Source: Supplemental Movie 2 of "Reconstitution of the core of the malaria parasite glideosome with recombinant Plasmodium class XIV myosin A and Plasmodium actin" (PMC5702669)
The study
The authors express the Plasmodium falciparum class XIV myosin PfMyoA and Plasmodium actin in Sf9 insect cells, and test the purified proteins in ATPase and in vitro motility assays.

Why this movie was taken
It is one of a pair comparing two actins on the same motor. There are no cells. PfMyoA carrying the light chains MTIP and PfELC is attached to the coverslip by a C-terminal biotin tag and is not labelled. The filaments, probably skeletal muscle actin (Plasmodium actin in the other movie), are stabilized with jasplakinolide and shown by actin-chromobody Emerald, which binds filamentous actin (white). Single panel, TIRF microscopy, 2 mM MgATP, 30 °C. Recorded at 5 frames/s for 24 s; played at 4x real time. Scale bar 3 µm.

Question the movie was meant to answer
How do filaments of this actin behave on a PfMyoA-coated surface with ATP, for comparison with the other actin?

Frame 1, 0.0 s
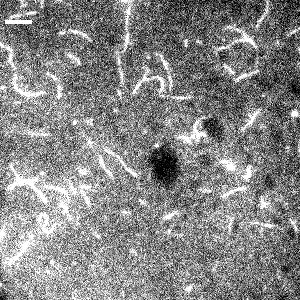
This is a reconstituted motor system, stripped to the parts that drive malaria parasite gliding and invasion. PfMyoA, with its light chains MTIP and PfELC, is tethered by its tail to the coverslip, leaving the unlabelled heads free to bind actin. In the parasite, this motor is anchored beneath the plasma membrane and pulls on actin coupled to surface adhesins. Here the geometry is similar, but the filaments are the only moving part. Each head binds actin, swings its lever arm as it releases phosphate and ADP, then detaches on binding new ATP. Known class XIV PfMyoA moves toward the barbed end, so filaments should glide pointed end first. The test is whether this actin, probably skeletal, supports continuous, directed gliding.

At the start, many filaments already lie on the motor bed. Chromobody-labelled actin ranges from pieces of about 1 µm to strands of roughly 10 µm, several of them in view along their whole length within the thin TIRF layer, so they are probably held at many points. Many are curved or hooked, as flexible filaments can be when they land or when motors steer their leading tips, and some cross or cluster. One frame cannot separate gliding from static binding, nor show polarity.

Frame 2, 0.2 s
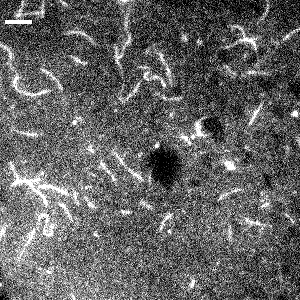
PfMyoA is driving the actin along: many filaments have already slid lengthwise by roughly 0.6–1 µm in 0.2 s, or about 3–5 µm/s as a rough two-frame estimate. Neighbouring filaments head in different directions while some bright spots stay put, which argues against flow or stage drift. The long S-shaped filament is the clearest case: its free tip advances while the body keeps the same bends, so each segment follows the path set by the tip. That is expected when many heads hold the filament close to the surface and limit sideways diffusion.

A single myosin stroke moves actin only nanometres, so this advance probably sums many brief strokes by a changing set of heads, each released by ATP before it becomes a drag. The leading ends are presumably pointed ends, though polarity is unlabelled. The bright tangle beside the dark patch largely stays in place, perhaps because its filaments are aggregated or pulled in opposing directions.

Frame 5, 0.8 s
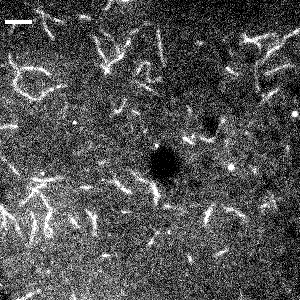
PfMyoA keeps the actin gliding without visible pauses, so many filaments stay propelled instead of making one short slip. The long S-shaped filament advances about 2 µm in 0.6 s, its tail following the same bends. A filament near the larger dark patch covers about 3 µm, so speeds remain roughly 3–5 µm/s. Bright spots and one short piece stay fixed; that piece may be held by inactive heads.

That second filament turns downward alongside the patch. Its free tip, ahead of the last bound head, probably fluctuates until another head captures it, setting the path for the rest; whether the patch deflects it is unclear.

Filaments also cross and separate. The branched cluster at lower left loosens as its arms slide apart, so much of it was probably overlapping filaments pulled along their own axes. The tangle beside the smaller dark patch has also rearranged along its rim, so my earlier reading of it as largely immobile was too strong.

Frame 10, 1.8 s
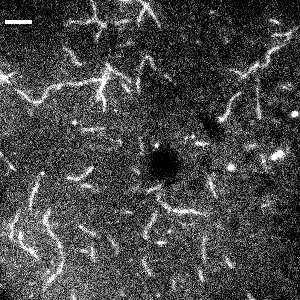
PfMyoA keeps this actin gliding at a steady rate: the S-shaped filament's front advances about 4 µm in 1 s, still inside the earlier speed range, and reaches a group of crossing filaments. Its main bends persist, so the bound heads still guide the body along the tip's path. Several spots and the short piece stay fixed.

The lower-left cluster has now separated into individual filaments, which strengthens the crossing explanation. The long curved filament left there is probably two meeting tip to tip, one coming down and the other up, rather than actin growing. The pair below the larger dark patch also crosses and parts, so contacts are mostly transient.

A bright aggregate appears on the right by 1.0 s and then travels about 3 µm, probably a bundle or coil that came down onto the motors. Beside the smaller patch, a filament lengthens away from a bright lower end, perhaps as heads draw a loose or coiled segment onto the surface.

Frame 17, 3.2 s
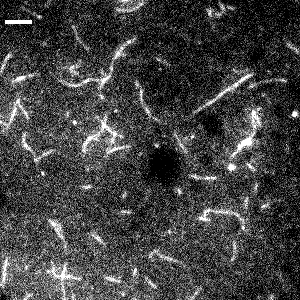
PfMyoA keeps propelling the actin along paths set by the filament tips, still at about 4 µm/s, with no sign of slowing. The S-shaped filament's front emerges from the crossing group and turns sharply upward, while its tail advances about 6 µm; the crossing neighbours neither stall nor capture it. A short filament passes the larger dark patch at a similar speed, so its heads remain active right beside it.

The long, wavy filament at upper right becomes nearly straight, probably because its leading end took a straighter track and the body followed, possibly with a second filament alongside. The filament beside the smaller patch has pulled its bright lower end away, so that end was probably its trailing end.

The bright aggregate moves less regularly, drifting toward a fixed spot, then stretching along a filament that slides into it. Motors may pull its actin in competing directions, or the filament may drag it. The fixed spots and short piece remain stationary.

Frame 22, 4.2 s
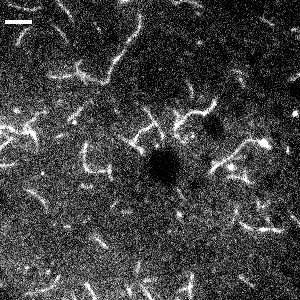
PfMyoA still drives fast gliding, but this second shows what happens when motor force meets a restraint. The bright aggregate stops by 3.4 s, and its actin then separates. One strand slides away upward, while another stays attached and reaches toward the lower left. Its tip advances only about 1.5 µm over the last 0.6 s, briefly hooking, while free filaments cover roughly 3–5 µm/s. The aggregate is therefore probably an anchor loading the motors on that strand, which supports competing pulls.

The long straight filament's tail advances about 5 µm, while its front turns down between the dark patches and curls among short neighbours. Its body also bends slightly off its original line, perhaps because the rear heads keep pushing while the front meets resistance.

The central curved filament reaches the larger patch's rim, its tip perhaps lifting out of the TIRF layer. The S-shaped filament glides on through its crossing group. Its front hardly gains between 3.2 and 3.6 s while its rear is still drawn in, then moves about 2–3 µm farther up by 4.2 s, with the body following the same sharp bend. The crossing delayed it briefly without holding it.

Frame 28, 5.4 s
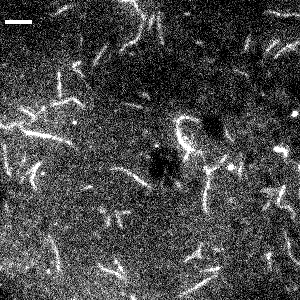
PfMyoA pulls the loaded strand free of its anchor, and the strand returns to normal gliding. By 4.4 s a gap separates it from the bright aggregate. Its tip then covers about 4 µm by 5.4 s, about 4 µm/s, with its tail following. This supports the aggregate as the restraint. The heads probably broke a weak attachment. The aggregate, last seen in place at 4.6 s, vanishes, and a similar one appears about 1.5 µm away at 5.4 s, so it probably came loose and re-landed.

Between the dark patches, actin instead bunches into a bright hook. The curling filament's front gains little ground after 5.0 s while its rear is still drawn in, which suggests buckling, although overlapping neighbours could add to the brightness.

Elsewhere gliding is steady: the U-shaped filament unbends along its own path toward the larger patch. That patch now contains faint signal, so it may no longer fully exclude or hide actin.

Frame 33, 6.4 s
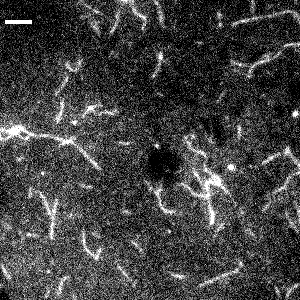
PfMyoA clears one actin jam and feeds another. The hook between the dark patches comes apart from 5.8 s, and its actin streams away from the smaller patch, so the buckle was reversible rather than a permanent tangle. By 6.2–6.4 s this actin converges with a short filament and the strand freed earlier. That strand's lower end now gains only a little over 1 µm in 1 s, while its upper part loops at 5.8 s and becomes a bright fold. Heads along the rear probably keep pushing against a slowed front, although the crossing filaments also add brightness.

The motors elsewhere show no general slowdown: the thick filament on the left and the two long ones at upper right each advance about 4 µm. Near the right edge, crossing actin briefly forms a ring, then opens into extended strands, while the bright aggregate disappears again.

The larger patch darkens again, so its faint signal was transient. As it fades, a piece of actin about 1 µm long appears at the lower rim by 5.8 s and then stays fixed. The formerly U-shaped filament slides past it along the rim and turns away, so the motors just beside that piece are working even though it does not move.

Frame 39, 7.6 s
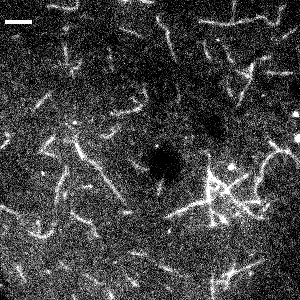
PfMyoA separates one group of overlapping filaments while the central jam opens only partly. On the left, the thick filament slides out of the bright cluster at its rear, which breaks into short filaments by 7.0 s. Its front advances almost 5 µm in 1.2 s, about 4 µm/s. At 6.8 s a second filament continues straight where the first bends down, so the thick strand was probably at least partly two overlapping filaments that followed separate tips.

Near the patches, the fold becomes a star of straighter, crossing filaments with arms reaching outward, so the motors seem to be pulling the actin taut along different axes. The formerly U-shaped filament enters this group, but its apparent tail barely moves after 7.2 s, probably because neighbours resist it; an overlapping filament could also hide its motion.

The pair at lower left crosses, overlaps and parts, whereas the fixed spots remain. This favours local entanglement over any general loss of motor activity.

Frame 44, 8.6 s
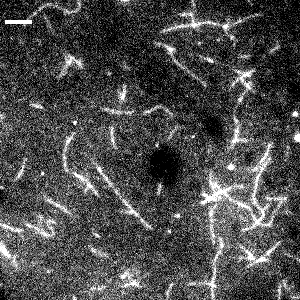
PfMyoA begins to empty the central star one filament at a time. The lower-left arm, whose tail had seemed stalled, is drawn in by about 4 µm in 1 s, near free-gliding speed, so that restraint was brief. Another filament slides out toward the upper right, separates by 8.2 s and overlaps the long curved filament. A short piece escapes downward and joins the pair below. Heads along each filament probably pull it free once weak contacts slip. A small loop appears within the core at 8.2–8.4 s, then is lost among the crossing strands, perhaps local buckling, though overlap could look similar.

The star's downward arm now nearly meets a filament rising from below, so the apparent long strand is probably two filaments converging, not growth. The curved filament on the right threads down into a new tangle, so release and jamming continue together.

Elsewhere, the thick left filament and the long upper one still advance about 4 µm, with no sign of motor fatigue.

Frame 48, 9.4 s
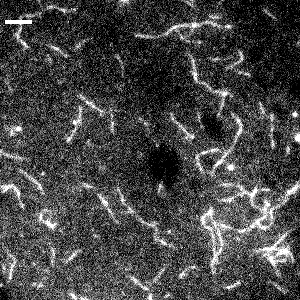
PfMyoA takes the central star apart, then creates new jams. One filament escapes toward the smaller patch by 9.2 s; a short piece gliding in from the right meets it there, and together they form a hook by 9.4 s, when the star's core is mostly open. The star's downward arm and the rising filament now lie side by side, supporting convergence rather than growth. The rising filament's tail moves up at about 4 µm/s, and a small loop forms at the top of the pair, probably where a front is obstructed.

Two apparent single strands also separate. The curved filament at left and the one feeding the right tangle each part into pieces moving opposite ways. Simple breakage would leave both fragments gliding in the original direction, so these were probably overlapping filaments of opposite polarity. The left piece passes a fixed spot without stopping.

The right tangle forms small loops while a thick strand slides out beyond the edge. The V-shaped pair below it coils into a new cluster. The upper long filament still advances 3–4 µm.

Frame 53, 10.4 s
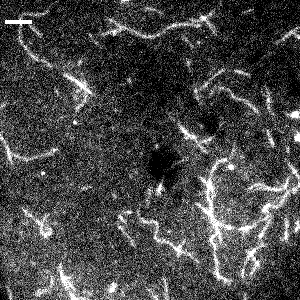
PfMyoA clears several jams by pushing blocked filament tips onto new tracks. The loop at the top of the central pair opens from 9.8 s: a strand rises out of it and meets the curved filament descending past the fixed spot. They overlap into one long apparent line, but by 10.4 s two short ends project sideways from it, probably rising tips now veering off. This fits an obstructed front, as I suggested, though overlap hides which tip belongs to which filament. The descending filament's tail still follows its own bend at about 4 µm/s, so the meeting does not visibly stall it.

The small loops in the right tangle straighten into strands, while the coiled cluster below unravels by 10.0 s, then forms a narrow loop. At lower left the reverse happens: a filament's tail advances roughly 3 µm while its front stays in a small ring, perhaps coiling around a pinned point. The long upper filament keeps gliding at 3–4 µm/s.

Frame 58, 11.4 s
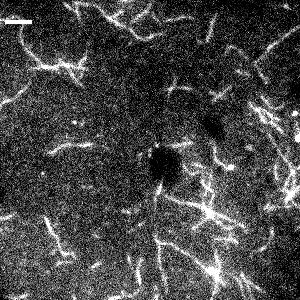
PfMyoA keeps sorting the actin along each filament's own axis, clearing some jams while new ones form. The central vertical strand splits from about 10.8 s: its lower part slides down and opens a gap below the crossing point, while its upper part stays above. It was therefore probably overlapping filaments of opposite polarity. The arc joining it from the right is drawn in, while an arm extends about 4 µm toward the larger patch, perhaps the same filament passing through.

At lower left, the small ring uncoils and its filament straightens by 11.2 s, so any pinning there was temporary. A bright aggregate, first seen near the lower central filament at 10.6 s, slows by 11.0 s and joins that filament's front; arms now radiate from it, so it may be a new anchor.

The curved filament at upper right reaches a fixed spot and becomes a bundle of nearly parallel strands, probably from buckling plus incoming neighbours. At upper left, a long curved filament joins a crossing pair by 10.6 s and small loops form in the group at 10.8–11.0 s, probably where crossing actin slows a front. The long upper filament still advances 4–5 µm.

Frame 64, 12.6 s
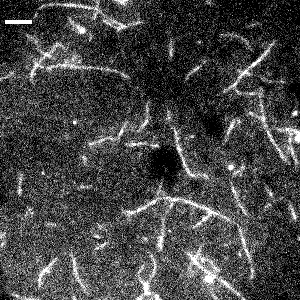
PfMyoA opens several jams at once, because most of the crossed filaments stay free to leave along their own axes. In the central tangle, a small loop straightens by 12.0 s and its strand pulls away upward beside the larger patch. The long arch left below then extends at both ends, about 4–5 µm each, so it is probably overlapping filaments of opposite polarity. A short branch beneath it does not move, perhaps held by inactive heads.

Filaments also get past apparent anchors. One strand reaches the bright spot near the patches, turns sharply down and leaves it behind at about 4 µm/s. The filament joined to the lower aggregate slides across it, its tail advancing about 4 µm while the aggregate barely shifts, so I was probably wrong to suspect a strong anchor there.

At lower left, a filament's front curls into a ring, opens into an arch and parts at the apex by 12.6 s, through separation of two filaments or breakage. The upper-left tangle also releases a filament at nearly 4 µm/s.

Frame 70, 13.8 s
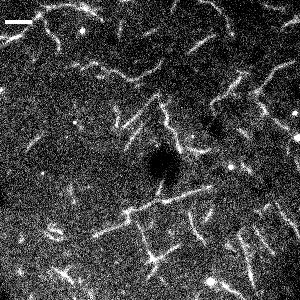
PfMyoA pulls the long arch below the larger patch apart, supporting the overlap view: by 12.8 s a gap opens, and the inner ends recede in opposite directions, the left one at about 4 µm/s. The right-hand filament draws in its tail by about 3 µm while its front gains only about 1 µm, and it bends into waves. Its rear heads are probably pushing against a slowed front. The arch's downward arm is pulled up into the left part, and a front then emerges to the upper right, probably the same filament turning.

The short, immobile branch under the arch now acts as an obstacle. A strand rising from the aggregate meets its lower end, kinks at 13.2 s, then crosses and separates by 13.8 s. In that frame the branch itself has left its place, its lower end drawn upward by almost 1 µm. Contact with the passing strand may have dislodged it, so working motors can again pull it along; its earlier hold was not permanent.

Left of the patch, filaments curl into narrow loops, then straighten and part. Motors still clear jams while restraints compress individual filaments.

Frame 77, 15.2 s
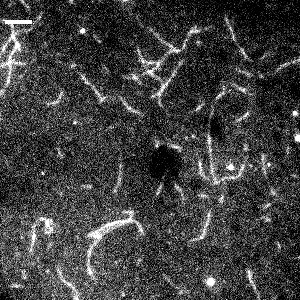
PfMyoA frees the filaments below the larger patch, so their crossings were only weak restraints. By 14.2 s the long line there splits. Its right part slides away at about 4 µm/s and curves around a fixed spot without being caught, while a filament rising from below leaves toward the patch. The short branch that had blocked a strand there now glides too, moving up at about 4 µm/s by 14.2 s and into the crossing line; its heads were therefore not permanently locked. The left part gathers into a thick bundle. One arm is drawn in on the right at roughly 3–4 µm/s as another extends downward on the left, so filaments are probably following the same bent track.

The wavy strand above the patch is pulled upward, its tail advancing less steadily than free actin. Its front enters a new crossing network, which may slow it, yet another filament leaves that network at 4–5 µm/s.

Beside the smaller patch, separate pieces line up into a strand of about 10 µm, probably overlap rather than growth. At lower left, a separate short filament glides up and touches the coiled actin by 15.2 s, looking briefly like an arm of it. A different short piece, at the larger patch's lower rim, stays fixed, consistent with locally inactive heads or a hold at the rim.

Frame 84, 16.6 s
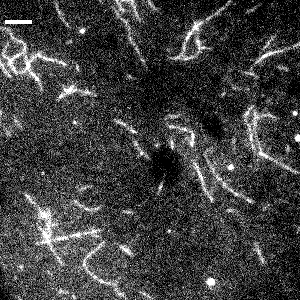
PfMyoA splits shared tracks into separate routes, showing that crossings redirect filaments without binding them tightly. The thick bundle at lower left opens into two filaments. Both tails move the same way at roughly 4–5 µm/s, but one filament runs straight ahead while the other follows the bend downward. This supports my reading of a shared track, with each leading tip choosing its own exit. The straight filament runs into the coiled actin, which becomes a bright cluster with radiating arms, probably a new jam from incoming filaments.

The strand beside the smaller patch separates into pieces by 15.4 s, supporting overlap over growth. The network above the larger patch also divides: one filament leaves upward, its tail moving at about 4 µm/s, while the actin left on its right forms a narrow loop. At upper left, another filament glides into a tangle that now contains several rings, probably curved or buckled filaments crossing. The short branch stays fixed.

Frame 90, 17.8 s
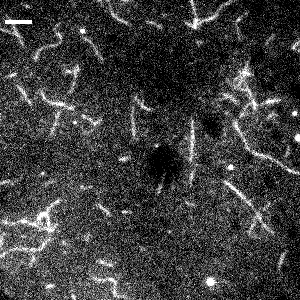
PfMyoA clears most of the upper-left rings by 17.2 s, as their actin slides out into separate strands, so crossings and curved paths made them rather than stable coiling. The jam at lower left also lets actin through: the straight filament that ran into it is drawn in by nearly 5 µm in 1.2 s, about 4 µm/s, while two arms extend leftward. It was therefore a weaker restraint than I suggested, although a small ring persists.

To the right of the smaller patch, motors first compact a loop into a bright cluster at 17.0–17.2 s, probably by pushing on slowed fronts. A strand then emerges upward and ends in a new knot with small rings by 17.8 s. Another filament's front advances toward the opening cluster at roughly 3–4 µm/s, perhaps supplying the next jam.

A free filament at the top still glides at about 4 µm/s; the short branch remains fixed.

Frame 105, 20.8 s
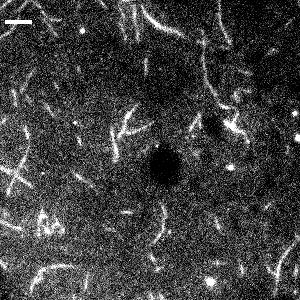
PfMyoA again splits overlapping actin by polarity. Left of the larger patch, a cluster straightens into one apparent strand by 18.8 s, then parts by 19.2 s; the two pieces slide in opposite directions at roughly 3–4 µm/s. The right piece next meets a descending filament, forming a temporary T and V.

The knot beyond the smaller patch opens by 18.4 s, and one strand leaves at 4–5 µm/s. The long filament below it is drawn upward, but its rear becomes a compact bright cluster, perhaps buckling with overlapping actin.

The small ring at lower left persists, unlike most loops. A filament passes a fixed spot at about 4 µm/s, enters the ring and coils there, suggesting a local obstacle. At the larger patch's lower rim, the long-fixed piece finally goes. From 19.4 s it lengthens away from the rim into a filament of about 5 µm, its front gliding at 3–4 µm/s while the rear end stays put; at 20.4 s the rear leaves too and the site is empty. This is too fast for growth and the actin is stabilized, so the piece was probably the visible end of a longer filament held off the motor bed, or was swept along by one emerging there. Its hold was not permanent, which weakens the case for irreversibly inactive heads.

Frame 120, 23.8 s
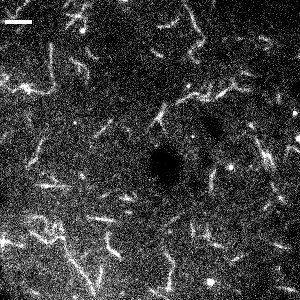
PfMyoA is still gliding this actin at full pace as the recording ends. The ring at lower left loosens at 21.2 s and is largely open by 21.8 s, so it was long-lived but not permanent. A long filament then runs straight through the site, its front averaging about 3.6 µm/s from 21.8 to 23.8 s. By 23.8 s new loops surround its kinked rear, so an obstacle there may bend actin repeatedly without holding it.

The compact cluster beside the smaller patch also opens. Its long filament is drawn upward through a zigzag that stays nearly in place while the tail passes along it, as expected when many heads confine the body to the tip's path. Filaments from both sides then meet above the patch, making one long apparent line, probably by overlap.

Over 24 s, freely gliding filaments hold about 3–4.5 µm/s with no general slowing, so motor activity and ATP appear sufficient throughout; the delays are local and mostly reversible. The comparison with the other actin needs its movie.

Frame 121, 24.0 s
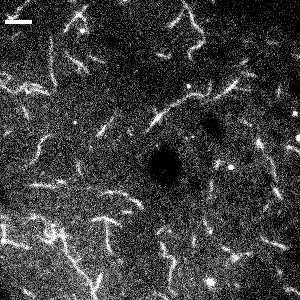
PfMyoA keeps the actin gliding through this last 0.2 s, with free filaments advancing roughly 0.6–0.9 µm, still about 3–4.5 µm/s. The long filament at upper right draws its tail around the lower bend of its zigzag while the upper bend stays put, as expected when bound heads hold the body to the tip's path.

The apparent long line above the patches opens near its middle. Its left part slides into the neighbouring cluster as the right part stays behind or moves away, which supports overlap. The kinked filament at lower left also pulls in its rear by about 1 µm, so the loops there still bend actin without holding it.

New contacts form meanwhile: two filaments left of centre make a T, and short ones at lower right a V. An arc of roughly 5 µm above the T replaces faint fragments too quickly for polymerization, so it is probably actin newly drawn down onto the motors, or aligned pieces.

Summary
PfMyoA, tethered by its tail to the coverslip, uses ATP to pull actin filaments across the surface. From 0.2 s to 24.0 s, free filaments glide lengthwise in many directions with no general slowing; about a hundred short, straight-moving ones have a median speed of 3.7 µm/s, most between 2 and 4.5. Each body follows the bends set by its tip (0.2–3.2 s), as expected when many cycling heads hold it near the surface. The leading tips are presumably pointed ends, though polarity is unmarked.

Crowding makes local trouble. A strand tied to a bright aggregate slows at 3.6–4.2 s, breaks free by 4.4 s and regains normal speed. Fronts that stall while their rears are pushed buckle into hooks, loops and tangles (5.0–6.4, 9.4, 17.0–17.2 s), and most open within seconds. Long apparent strands often split into pieces gliding in opposite directions (9.4, 11.4, 13.8, 19.2 s), so they were probably overlapping filaments. Several spots and a few pieces of about 1 µm stay put throughout, while two other held pieces are released: one below the arch at 13.8 s, and one at the larger patch's rim, fixed from 5.8 s, at 19.4–20.4 s.

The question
This movie partly answers the question. For the actin shown, the behaviour is clear: PfMyoA moves nearly all the filaments fast, smoothly and continuously, and delays are local. The best evidence is the long S-shaped filament at 0.0–4.2 s, the freed strand at 4.4–5.4 s, and free filaments still moving at about 3–4.5 µm/s at 23.8–24.0 s. In later work, phosphorylated PfMyoA moved skeletal actin at about 3.9 µm/s at 30 °C [PMC6650474], which fits, but other work found no speed difference between skeletal and stabilized Plasmodium actin [PMC7994445], so speed cannot tell which actin this is. In the companion movie, filaments also glide continuously; measured the same way they are slower, about 2.8 µm/s, if it was recorded at the same rate. One field of each is too little to call that a difference between the actins. There is also no ATP-free control, although movement in many directions argues against flow or drift.

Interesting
1. Filaments from under 1 to about 2 µm glide at the same mean speed, 3.6–3.8 µm/s, and the roughly 10 µm S-shaped one keeps pace (1.8–3.2 s). Speed may be set by head detachment rather than head number, if the surface is dense with motors. Moderately sure; tracked speeds of longer filaments look slightly lower, but bending biases them. Track tails against length at several PfMyoA densities.

2. Loops recur at one lower-left site (0.0–0.8, 8.6–10.6, 13–21.6, 23.8 s), and different filaments coil there and then leave. A surface defect or a patch of weak or inactive heads may stall the tips; between 3 and 6 s filaments pass without looping. Fairly sure of the recurrence, unsure of the cause; label PfMyoA and map it against loop sites, or compare surfaces after spinning out ATP-insensitive heads, as later assays did [PMC6650474].

3. The piece at the larger patch's rim stays fixed from 5.8 s, then from 19.4 s lengthens into a filament of about 5 µm that glides away at 3–4 µm/s. It may be the end of a longer filament whose rest lay off the motor bed until heads captured it. Low confidence, because an emerging filament could have swept up a separate piece; image with two filament labels and a deeper illumination layer.

